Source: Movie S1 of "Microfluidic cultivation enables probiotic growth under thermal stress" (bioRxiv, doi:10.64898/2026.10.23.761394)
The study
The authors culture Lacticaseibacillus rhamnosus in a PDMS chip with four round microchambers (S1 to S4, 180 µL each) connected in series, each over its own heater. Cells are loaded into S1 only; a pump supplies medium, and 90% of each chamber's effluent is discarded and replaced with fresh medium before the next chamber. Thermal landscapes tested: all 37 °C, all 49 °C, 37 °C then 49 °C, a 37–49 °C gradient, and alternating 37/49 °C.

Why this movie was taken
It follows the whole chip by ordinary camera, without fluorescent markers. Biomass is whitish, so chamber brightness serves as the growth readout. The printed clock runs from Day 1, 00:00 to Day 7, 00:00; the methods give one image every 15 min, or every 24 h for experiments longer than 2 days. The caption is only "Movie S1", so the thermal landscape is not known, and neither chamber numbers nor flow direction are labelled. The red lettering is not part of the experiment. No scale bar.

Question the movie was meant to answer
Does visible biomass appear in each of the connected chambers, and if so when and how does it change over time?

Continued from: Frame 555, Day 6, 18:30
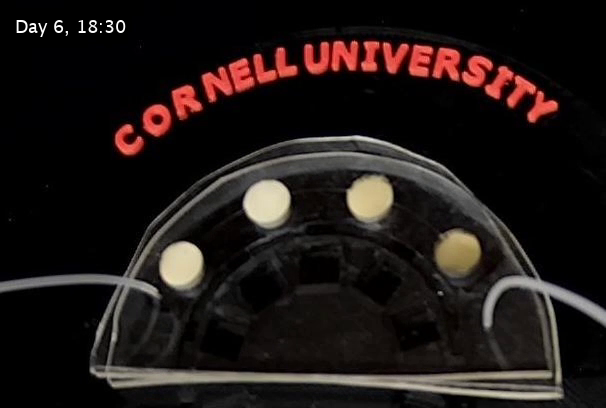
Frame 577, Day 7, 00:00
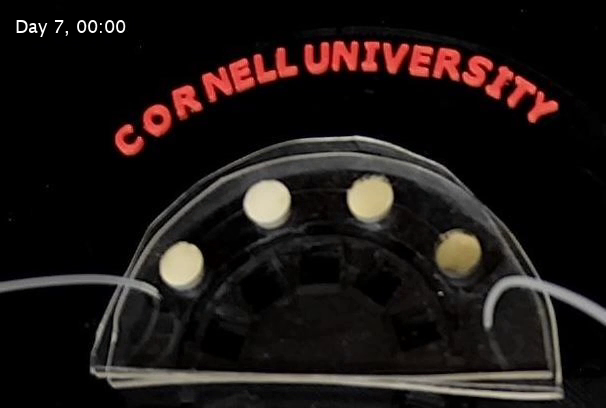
The bacteria end the week holding all four chambers, with production and retention of biomass roughly balancing loss. From 18:30 to Day 7, 00:00 the second chamber stays uniformly full, and the third and fourth keep their recent cover without catching up in brightness. Several doublings would fit into this time if growth were unhindered, so acid, limited nutrients or heat probably slow division, or washout removes the surplus. Dead or arrested cells would also keep scattering light.

The first chamber's cells appear to lose a little cover at the outer rim: a small nick shows from about 20:15 and is still there at 00:00. Local detachment or a trapped gas bubble could cause it, but the dense mass does not collapse.

Visible biomass therefore appeared everywhere within 15.5 hours, but dense cover came in order along the chain, on about Days 2, 2, 5 and 6. Delayed establishment and rising temperature both still fit this, so the thermal landscape remains unresolved.

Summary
*L. rhamnosus* cells divide, settle or stick, and are carried by flow through four linked chambers, where growth and retention must outpace washout. All chambers are dark at Day 1, 00:00, when the inoculum is too sparse to see. Biomass is visible in the first and third chambers by about 10:30 and in all four by about 14:00; the first patch then doubles in brightness roughly every 1 to 1.3 hours, while loose clumps drift in the other three. The first chamber is full by Day 2, 00:00. The second holds a notched mass, then fills between about 18:00 and 23:00 on Day 2, as haze begins in the third and fourth. That haze thickens slowly through Days 3 and 4, more strongly in the third. On Day 5 the third nearly fills within 15 minutes, by 13:00, and the fourth brightens over the next hour and a half. The fourth is largely covered on Day 6, mostly between 10:00 and 11:00. Cover then persists to Day 7, 00:00, with the last two chambers duller. Growth probably balances loss late on, limited by acid, nutrients or heat, but viability is not shown.

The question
Yes: visible biomass appears in every chamber. The movie answers this clearly, and the timing and course only partly. The Day 1, 00:00 frame shows none; Day 2, 04:30 shows a full first chamber and progressively less cover along the chain. Day 3, 18:30 shows two full chambers; Day 5, 00:30 shows haze throughout the last two; Day 7, 00:00 shows all four covered. Brightness saturates and cannot separate growth, import, settling and dead cells. Flow from the first chamber to the fourth is likely, because the fourth's haze follows the third's by 30 to 45 minutes and the Day 5 change passes down the chain. The thermal landscape remains unresolved, although fast growth in the first chamber argues that it was well below 49 °C, where strain GG nears its growth limit (PMC13153081).

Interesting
1. A lobe beside the fourth chamber's wall patch appears and vanishes more than 40 times on Days 2 to 4, usually within 15 to 30 minutes and always at the same place, then fades out on Day 5. This is too fast for division. Loose cells may collect and detach at a port or eddy, or gas may move there. I am confident of the speed and place, not the cause. Close-up imaging every few seconds, with a cell-free control, would tell.

2. The second and third chambers fill late after long holds, and the third does so far too fast for growth, in sequence with its neighbours. A pulse of dislodged cells probably delivered or spread existing biomass. Slower acclimation to heat or acid, or genetic adaptation, may still decide when a chamber can keep what it receives. The pattern is clear; the mechanism is a guess. Flow and pressure records with images every minute would test the pulse. Sampling before and after for viable counts, pH and growth at 37 and 49 °C, with an all-37 °C control, would test adaptation.

3. The second chamber's biomass becomes whiter than the first's by Days 5 and 7, reversing the order on Day 3, while the lettering stays nearly constant until a camera-wide dimming late on Day 6. It may pack more densely, or the first may be ageing or starving. I have moderate confidence in the difference and low confidence in the cause. Calibrated optical density, dry mass and live/dead staining would test it.

